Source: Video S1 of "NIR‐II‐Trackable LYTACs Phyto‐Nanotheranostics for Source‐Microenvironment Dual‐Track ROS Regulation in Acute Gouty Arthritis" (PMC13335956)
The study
The authors build small particles, TPR-LYTACs, with a core of tea polyphenols and acid-treated rutin. The core carries an antibody against NOX2 (gp91phox, a membrane enzyme that makes reactive oxygen species) and maleylated albumin, a ligand for the macrophage scavenger receptor MSR1. They test the particles in cultured macrophages and in rats.

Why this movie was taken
It is the live-imaging part of the tests of how the particles interact with cells. It shows M1-type macrophages (the mouse RAW 264.7 line elsewhere in the paper; not restated for the movie) given FITC-labelled particles. Green: TPR-LYTACs-FITC. Red: lysosomes (Lyso-Tracker Red). Blue: nuclei (Hoechst 33342). There are four unlabelled panels of the same field; they appear to be: top left, merged fluorescence; bottom left, the same over transmitted light; bottom right, transmitted light with green; top right, green, with blue at least in the last frame. Dose, frame interval, duration and scale are not given; many frames are repeats.

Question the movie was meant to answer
Does the particle signal become associated with the macrophages, and if so when, where, and how is it placed relative to the lysosomes?

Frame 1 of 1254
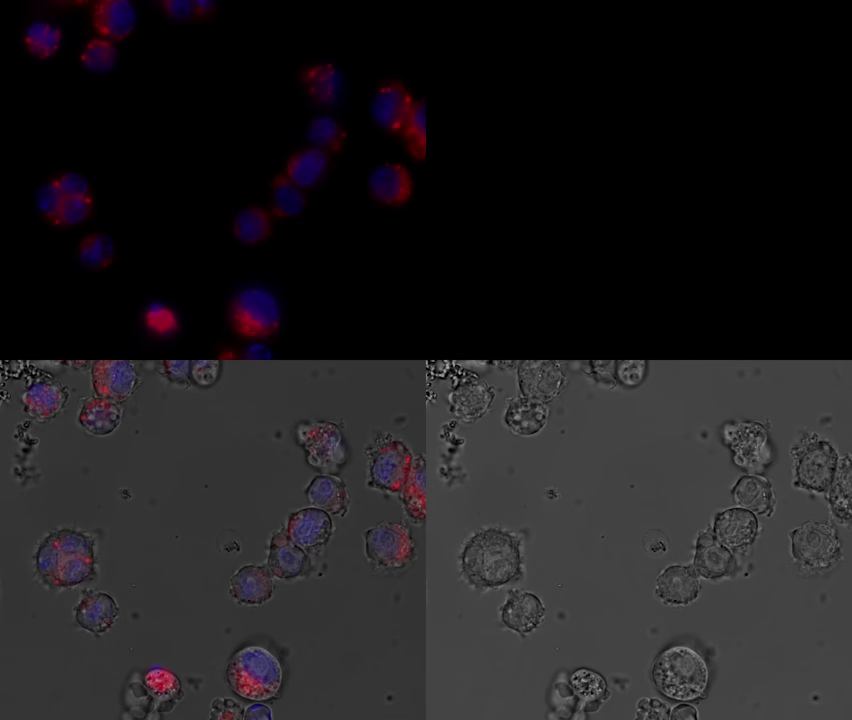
These macrophages are professional engulfers. Scavenger receptors such as MSR1 bind modified proteins at the surface and carry them through endosomes into acidic, protease-rich lysosomes. NOX2 sits in the plasma and phagosome membranes, where, once assembled with its cytosolic partners, it passes electrons from NADPH to oxygen to make superoxide. TPR-LYTACs are designed to bridge the two, so that MSR1 uptake would drag NOX2 to lysosomes for degradation. The movie can test only the particle's part of this route, because neither receptor nor NOX2 is labelled.

At the start, the cells have no detectable particle signal in the merged view; the FITC panel is blank even for Hoechst, so it cannot serve as a baseline yet. Most cells are rounded with ruffled, spiky edges, a membrane probably active in sampling the medium. Lyso-Tracker, which accumulates in acidic compartments, marks puncta around the nuclei, so the cells are keeping lysosomes acidified. One cell in the chain already carries a large rounded body filled with Lyso-Tracker beside its nucleus, probably an acidic vacuole. The large round cell gathers its lysosomes on one side of its nucleus, probably near the microtubule-organizing centre. One cell holds about three nuclear profiles, suggesting multinucleation or overlapping cells. A small cell filled with intense Lyso-Tracker beside pale blebs may be stressed or dying, so it is a poor guide to normal uptake. FITC dims in acid and bleaches quickly (PMC12570321), so lysosomal arrival could be under-reported.

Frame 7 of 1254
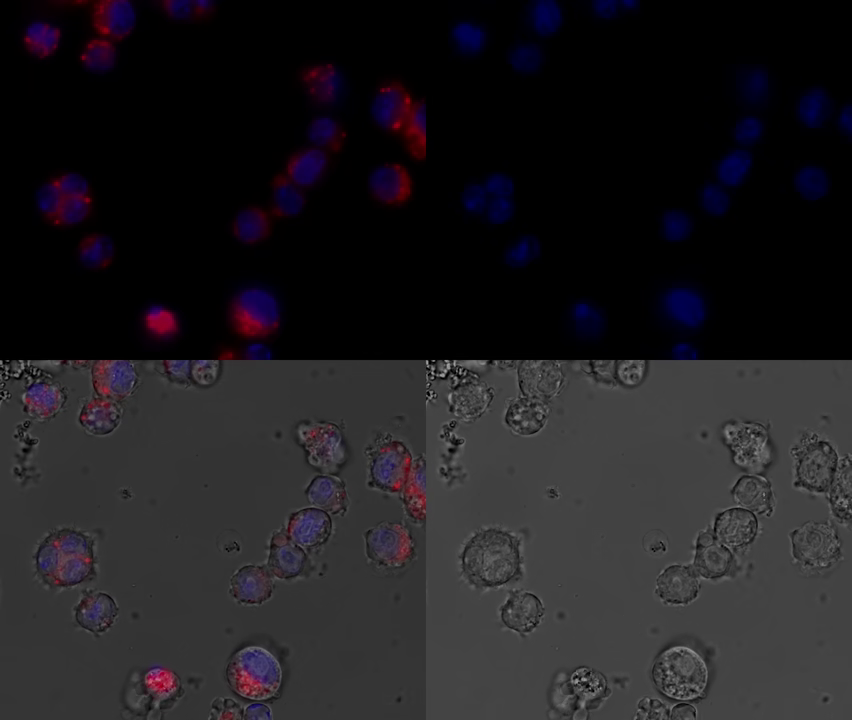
The macrophages have still not acquired detectable particle signal, and their nuclei and lysosomes hold almost the same positions, so uptake has not visibly begun. The nuclei newly shown in the FITC panel were already stained in the merged view, so this panel has only now started; Hoechst has not just entered. Nuclei without FITC make a usable baseline, although cells and empty background are both fully dark, so weak binding below the display floor would be missed.

The nuclear view separates three profiles within one large cell outline, which favours multinucleation, though stacked cells remain possible. The small cell filled with Lyso-Tracker has a compact bright Hoechst spot beside a dim diffuse patch, and the pale blebs next to it have shifted shape. Condensed chromatin with active blebbing would fit a dying cell, probably apoptotic, but no death marker confirms this. Its neighbours keep discrete lysosomal puncta, consistent with maintained acidification.

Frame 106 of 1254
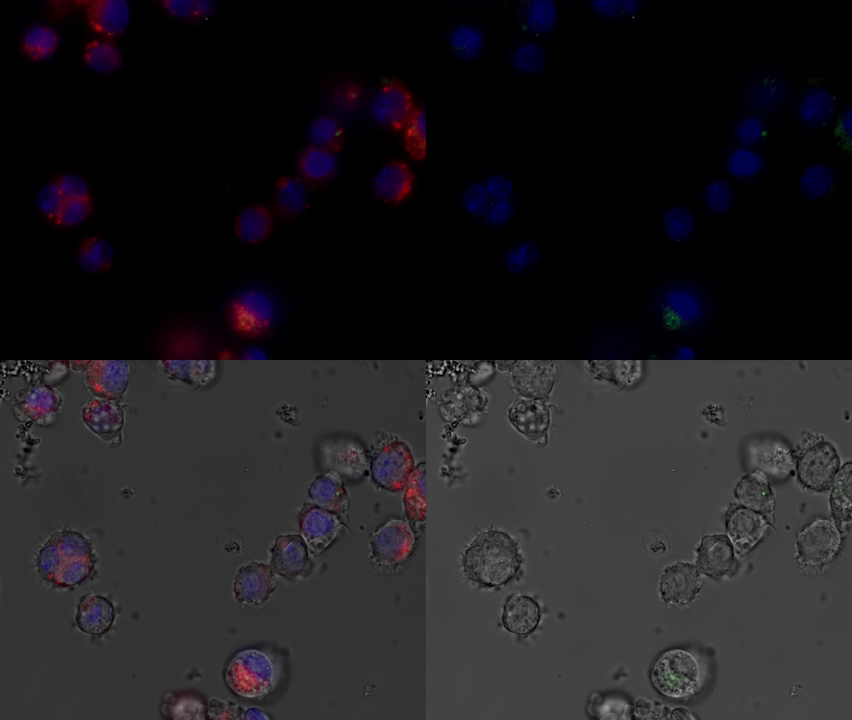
The macrophages have begun to acquire particles, unevenly from cell to cell. The large round cell and a cell touching the upper ruffled one lead together. In the round cell, FITC flickers at the Lyso-Tracker cluster beside the nucleus around frame 34, then becomes steady from about frames 55–67 and brightens, so the merged view shows mixed signal there. The flicker suggests that particles were arriving before the display could show them reliably. Bleed-through is unlikely, because the equally Lyso-Tracker-rich cells showed no FITC earlier. The particles are probably in endosomes or lysosomes gathered there, though this view cannot exclude particles lying above or below them. No FITC rim preceded the cluster, so surface binding was either brief or too sparse to detect.

A bright punctum appears on the upper chained cell from about frame 70, at a refractile granule visible since the first frame. Particles have therefore probably collected at an existing structure on or in that cell, beside Lyso-Tracker. Fainter specks reach cells farther along. The three-nucleus cell has almost none, so delivery or uptake capacity differs between cells. Another chained cell extends a pointed protrusion, showing active cytoskeleton. The suspected dying cell has left focus, probably lifting off, so its blurred Lyso-Tracker does not show lost acidity.

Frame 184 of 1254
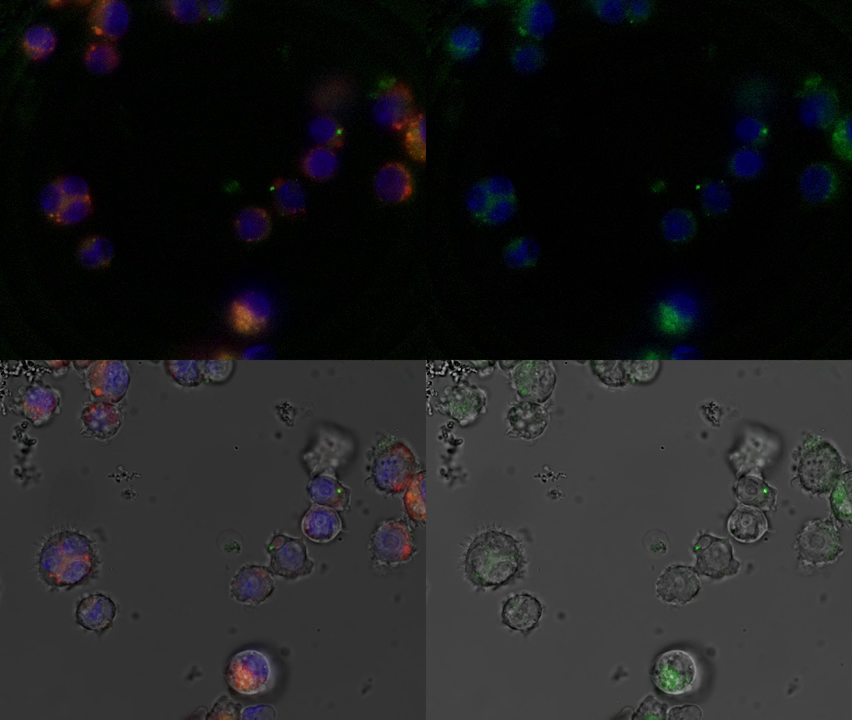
Uptake is spreading through the population, so the cells that lagged were slower rather than unable to take up particles. The three-nucleus cell gains FITC puncta early in the interval, then signal builds between its nuclei, where its Lyso-Tracker also lies. The large round cell and the cell touching the upper ruffled one stay ahead; the round cell's juxtanuclear cluster is now strongly mixed, consistent with continued delivery to the endolysosomal region. Much of the latest step in brightness coincides with a brighter background, so the diffuse cellular haze could be partly display scaling or autofluorescence; the puncta are firmer evidence.

Some particle signal remains outside obvious lysosomes. A bright punctum appears near midway at the edge of a chained cell and stays there. It sits against the rim of that cell's rounded, Lyso-Tracker-filled body, which was present before any FITC, so it may be cargo bound outside or docked beside an existing acidic vacuole. The upper ruffled cell carries a FITC patch with little Lyso-Tracker on ragged material along its margin that was already there in the first frame. A pale remnant between cells carries FITC comparable to theirs, so particles probably adhere nonspecifically too, and association alone cannot prove MSR1 binding.

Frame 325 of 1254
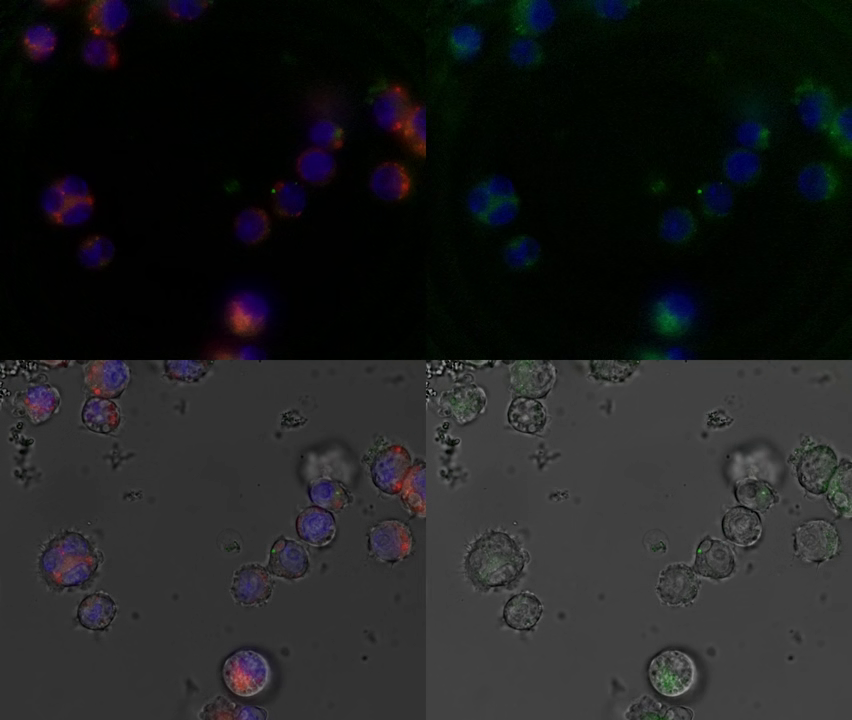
The macrophages have moved from gaining new particle signal to handling what they hold. In the large round cell, FITC fades gradually within the juxtanuclear cluster, also relative to the cell-free remnant, while Lyso-Tracker stays strong, so the merged signal shifts toward the lysosomal marker. Acid quenching of FITC or breakdown of its carrier would fit delivery to lysosomes, but bleaching or the cell's softer focus could do the same. The FITC background rises meanwhile, so a darker display does not explain the loss, and less signal need not mean fewer particles.

The edge sites diverge. In the upper chained cell, the bright punctum persists, then late in the interval gives way to a fainter patch beside the nucleus, perhaps through internalization and dispersal, or by leaving focus. The angular cell farther down the chain keeps its punctum at the rim of the membrane-bounded oval. That oval was there before any particles and is filled with Lyso-Tracker, so it is probably an acidic vacuole rather than a macropinosome forming around cargo. The upper ruffled cell still carries FITC on the ragged material at its outer margin, so some material remains apart from lysosomes.

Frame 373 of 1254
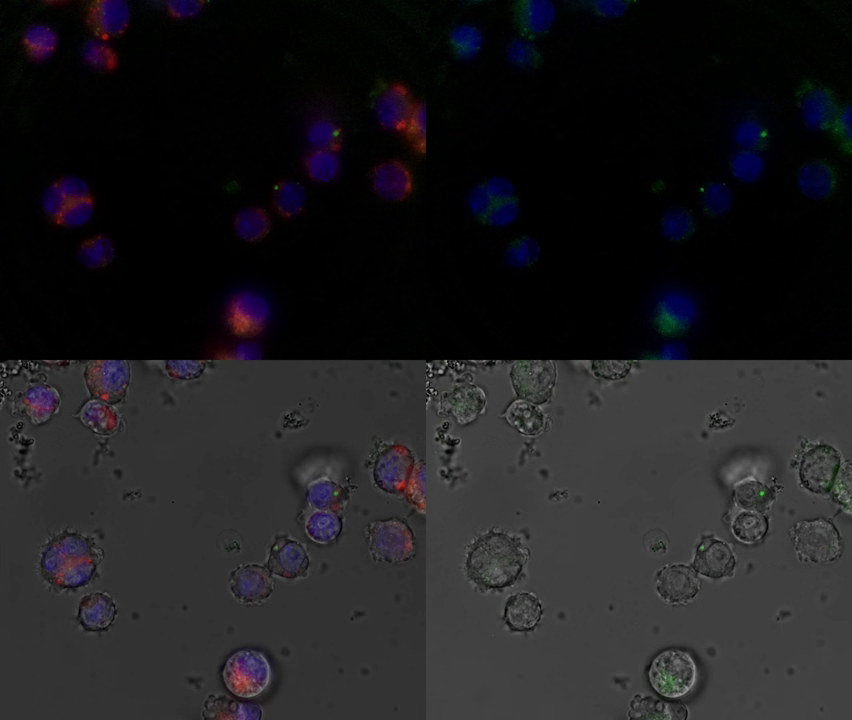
The macrophages hold most of their particle cargo, and the clearest change is in the upper chained cell. Its diffuse FITC patch sharpens early in the interval into a bright punctum beside the nucleus, then persists. That weakens my earlier suggestion of internalization and dispersal: a compact deposit probably left and re-entered focus, although vesicles could also have clustered or fused. The punctum lies within the cell outline and is still mostly distinct from neighbouring Lyso-Tracker, so it could be in a non-lysosomal endosome or on the membrane above.

The large round cell keeps FITC within its Lyso-Tracker cluster. Its dimming and recovery track the whole FITC panel, so they do not show further degradation.

The cells remain motile: the second chained cell rounds up, pulls away from the punctum-bearing cell below and closes on its upper neighbour. In the vacuolated cell of the upper pair, the outline distorts and Lyso-Tracker gathers along one side, suggesting cytoskeletal and lysosomal rearrangement without much new FITC.

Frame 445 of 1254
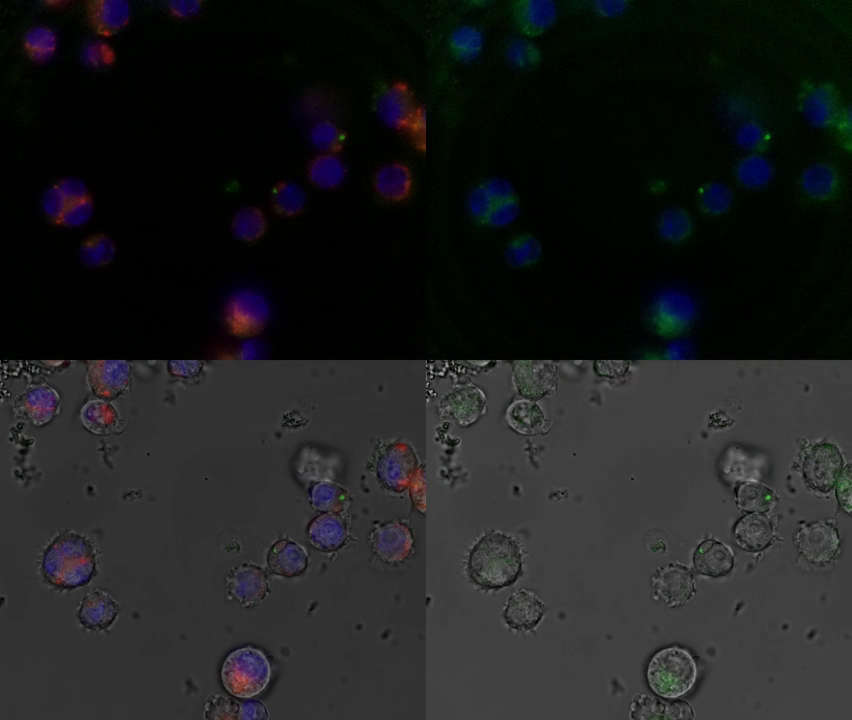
The macrophages keep changing shape while their particle cargo stays largely in place, so this interval shows retention more than new delivery. FITC looks stronger in the last frame in the round and three-nucleus cells, but the background rises with it, which is poor evidence for fresh uptake.

The second chained cell loses its smooth, bright-rimmed outline and puts out short, spiky protrusions. The rounding I noted earlier was therefore transient, and this cell probably rebuilt an actin-rich surface rather than detaching or dying.

In the upper chained cell, the bright punctum shifts along with the nucleus. That coupling argues for cargo held in or on this cell rather than debris stuck to the dish. It remains mostly separate from Lyso-Tracker, so lysosomal delivery is still not shown there. The angular cell farther down retracts its pointed tip and keeps its punctum against the Lyso-Tracker-filled oval at its margin. The two signals touch without filling the same space, so the cargo is beside an acidic compartment, and entry into it is not resolved.

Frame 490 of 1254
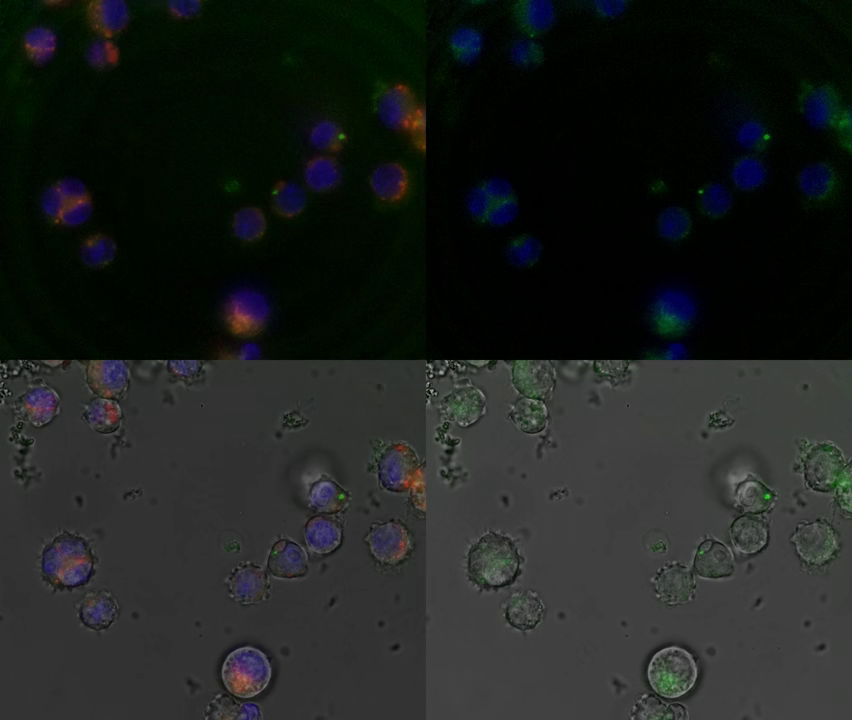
The macrophages keep their particle cargo through another round of surface remodelling, with no clear new delivery. In the upper chained cell, the FITC punctum stays beside the nucleus at a drawn-out margin. Lyso-Tracker lies next to it but still does not clearly overlap, so fusion with an acidic compartment is not shown. The angular cell's Lyso-Tracker-filled oval and the punctum at its rim persist together as the cell changes outline, which fits a lasting acidic vacuole with cargo held against it.

The second chained cell smooths its spiky outline again, probably through reversible actin remodelling. The vacuolated cell of the upper pair also loses its bright-rimmed, vacuolated look while keeping Lyso-Tracker in clumps along one side. The blurred cell touching the upper chained cell drops further out of focus as its Hoechst signal fades, suggesting it is lifting off.

The more mixed merged signal at the end is not evidence of more lysosomal delivery, because the cell-free background and the remnant brighten with it.

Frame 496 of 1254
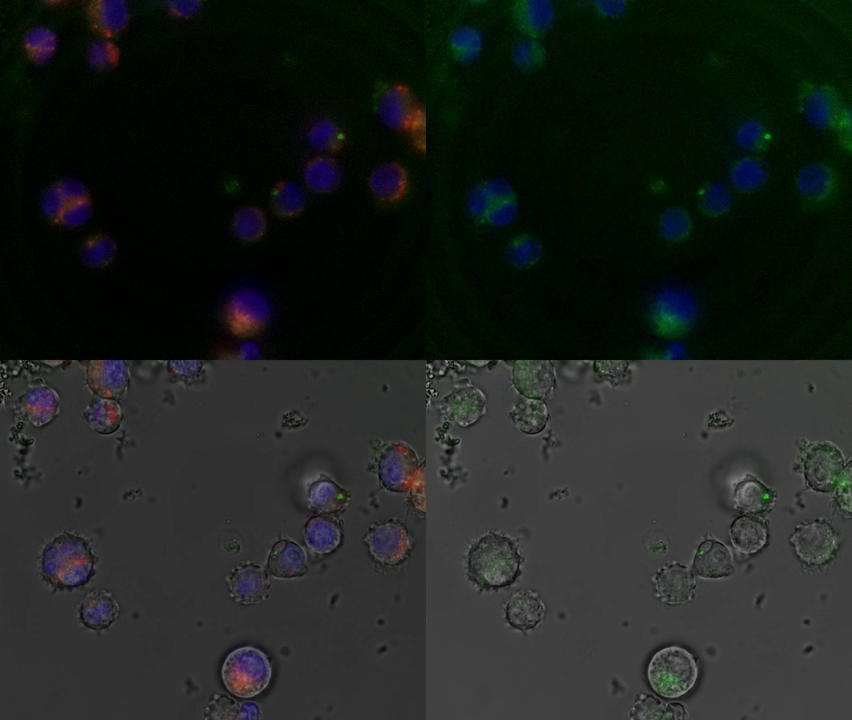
The macrophages show no clear new uptake or lysosomal delivery over this short interval; they hold the cargo they already had. FITC haze strengthens around nearly every nucleus in the FITC panel, but the cell-free background and the remnant brighten with it. The merged view of the same cells loses FITC background and shifts toward Lyso-Tracker. One set of cells cannot be both gaining and losing particles: the FITC panel is repeating the brightening that the merged view showed about six frames earlier, so it lags the other views. Colour mixing is best judged within the merged view, and neither brightening measures delivery.

By position, the round cell's FITC still lies in its juxtanuclear Lyso-Tracker region, and the three-nucleus cell's still lies between its nuclei. The upper chained cell keeps its compact punctum beside the nucleus, still largely distinct from Lyso-Tracker. The angular cell retains its oval and marginal punctum, which looks softer, but too slightly to suggest cargo processing. Cell outlines barely change, so surface remodelling is slow on this timescale.

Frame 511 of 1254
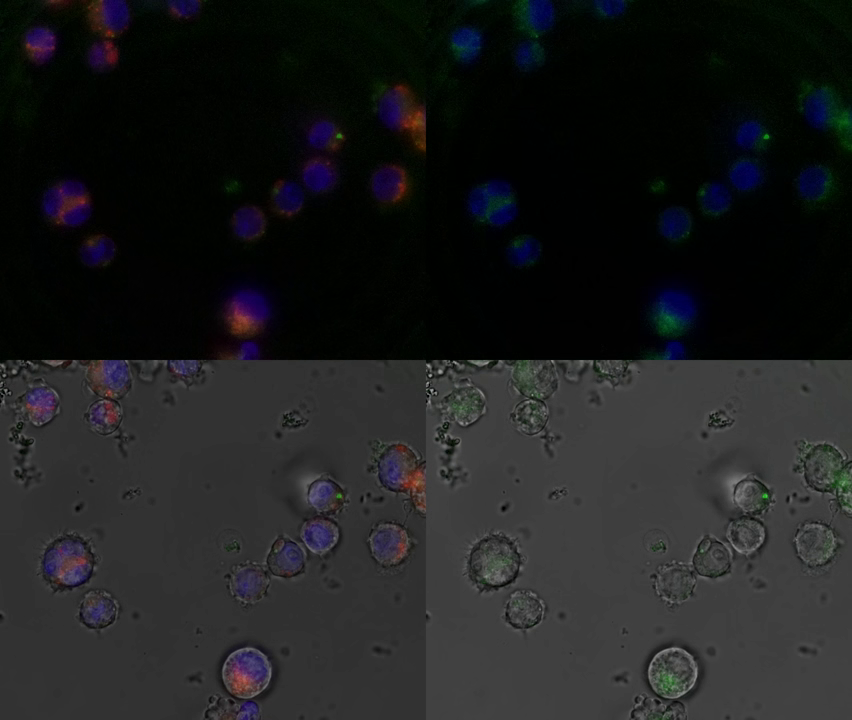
The macrophages retain their particle cargo without clear new uptake, and this interval helps separate real cargo from haze. FITC weakens around nearly every nucleus as the cell-free background darkens. A loss shared by all cells, the remnant and the medium is better explained by display scaling than by degradation or export, and it strengthens the case that the earlier perinuclear haze was not fresh uptake.

What survives the darkening is localized signal: the round cell's juxtanuclear region, the strip between the three nuclei, and the upper chained cell's compact punctum. These are the more credible particle deposits. The upper cell's margin is slightly less drawn-out, and its punctum stays with it beside the nucleus, next to Lyso-Tracker but not clearly merged with it. The angular cell keeps its oval, while its marginal punctum dims and broadens more than the general fading explains. Part of this cargo may be leaving focus or spreading along the vacuole rim, and one short interval cannot tell these apart.

The three-nucleus cell bears fine, spiky projections, probably actin-based, so its surface remains active without visibly gathering more particles.

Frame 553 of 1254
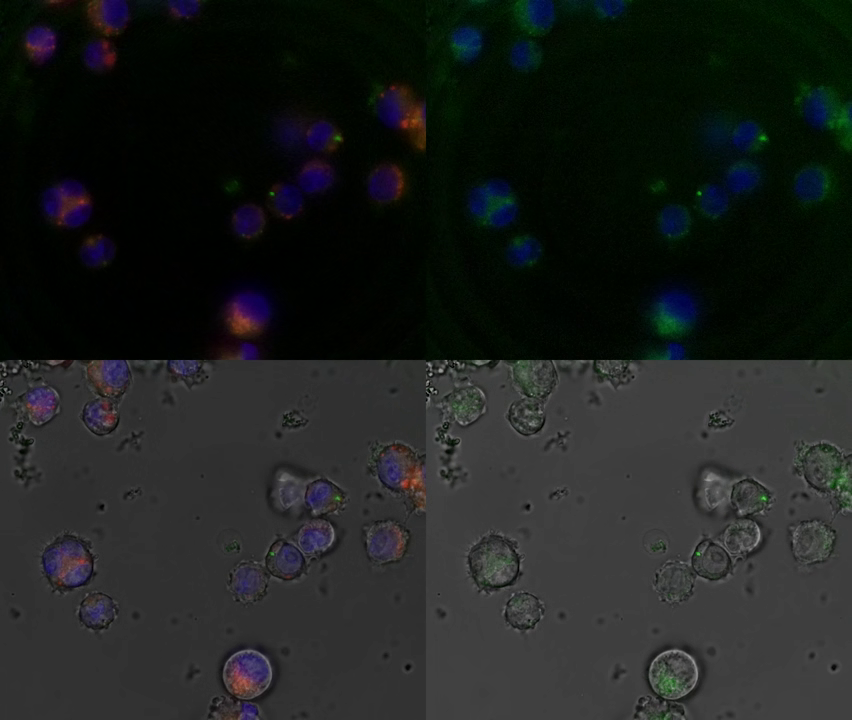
The angular chained cell's particle deposit becomes compact again. Dim and broad before, its marginal FITC tightens into a sharp punctum about midway through the interval, then brightens and ends slightly farther from the nucleus. The FITC background rises too, but the neighbours' deposits do not sharpen this way and the deposit also brightens relative to the cell-free remnant, so scaling alone is a poor explanation. Because the softening reversed, a shift in focus or cell height is likelier than dispersal. The oval beside it persists and still contains Lyso-Tracker, with the punctum at its rim inside the cell outline. Cargo docked at or bound beside an acidic vacuole would fit; entry into it is not shown.

The upper cell becomes pointed and keeps its punctum on the pointed side, again moving with the cell. Its blurred neighbour regains a transmitted-light outline and faint Hoechst signal, which weakens my suggestion that it was lifting off; it is probably settling back or changing height. The round and three-nucleus cells simply retain their juxtanuclear cargo.

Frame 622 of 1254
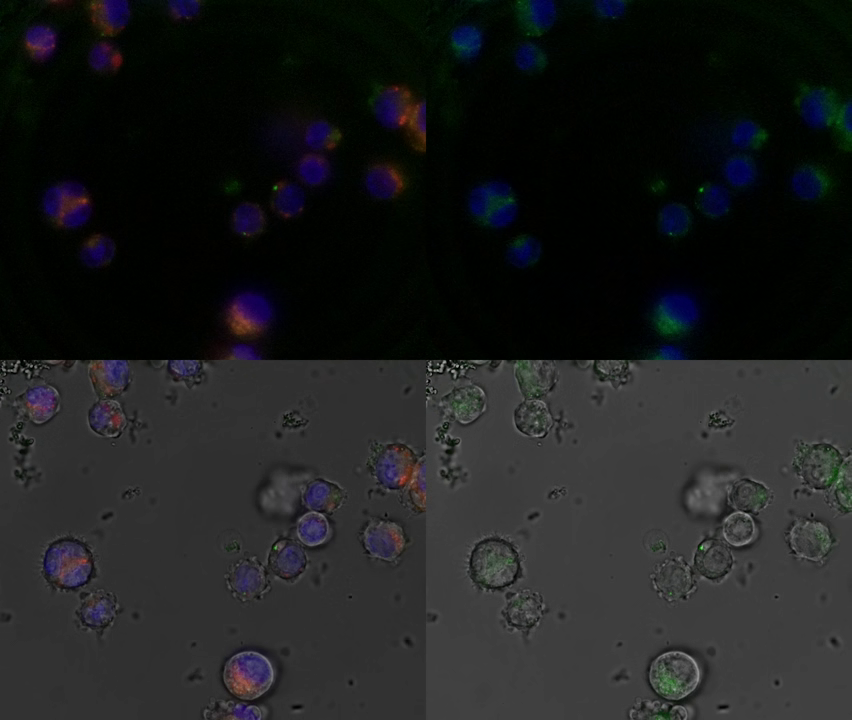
The two chained macrophages with the brightest cargo now diverge. In the upper cell, the compact FITC punctum softens about midway, then ends as a fainter, several times broader patch beside the nucleus. Background dimming cannot explain this, because the angular cell's punctum stays compact. The upper cell's patch now lies partly among Lyso-Tracker signal, so dispersal within the endolysosomal region or acid quenching is possible. However, this deposit blurred and re-sharpened before, so movement in depth is at least as likely, even though the nucleus stays sharp.

The angular cell rounds out while its punctum remains at the rim of its Lyso-Tracker-containing oval. The two are in close contact but FITC does not spread through the oval, so cargo appears held beside an acidic vacuole without completed entry. The lowest chained cell gains a tiny, persistent edge punctum, perhaps newly bound or internalized cargo.

The second chained cell rounds up again with a smooth rim, supporting reversible remodelling. Its blurred upper neighbour briefly regains a clearer nucleus, then loses it, so my "settling back" reading did not hold; it is changing height and may be loosely attached.

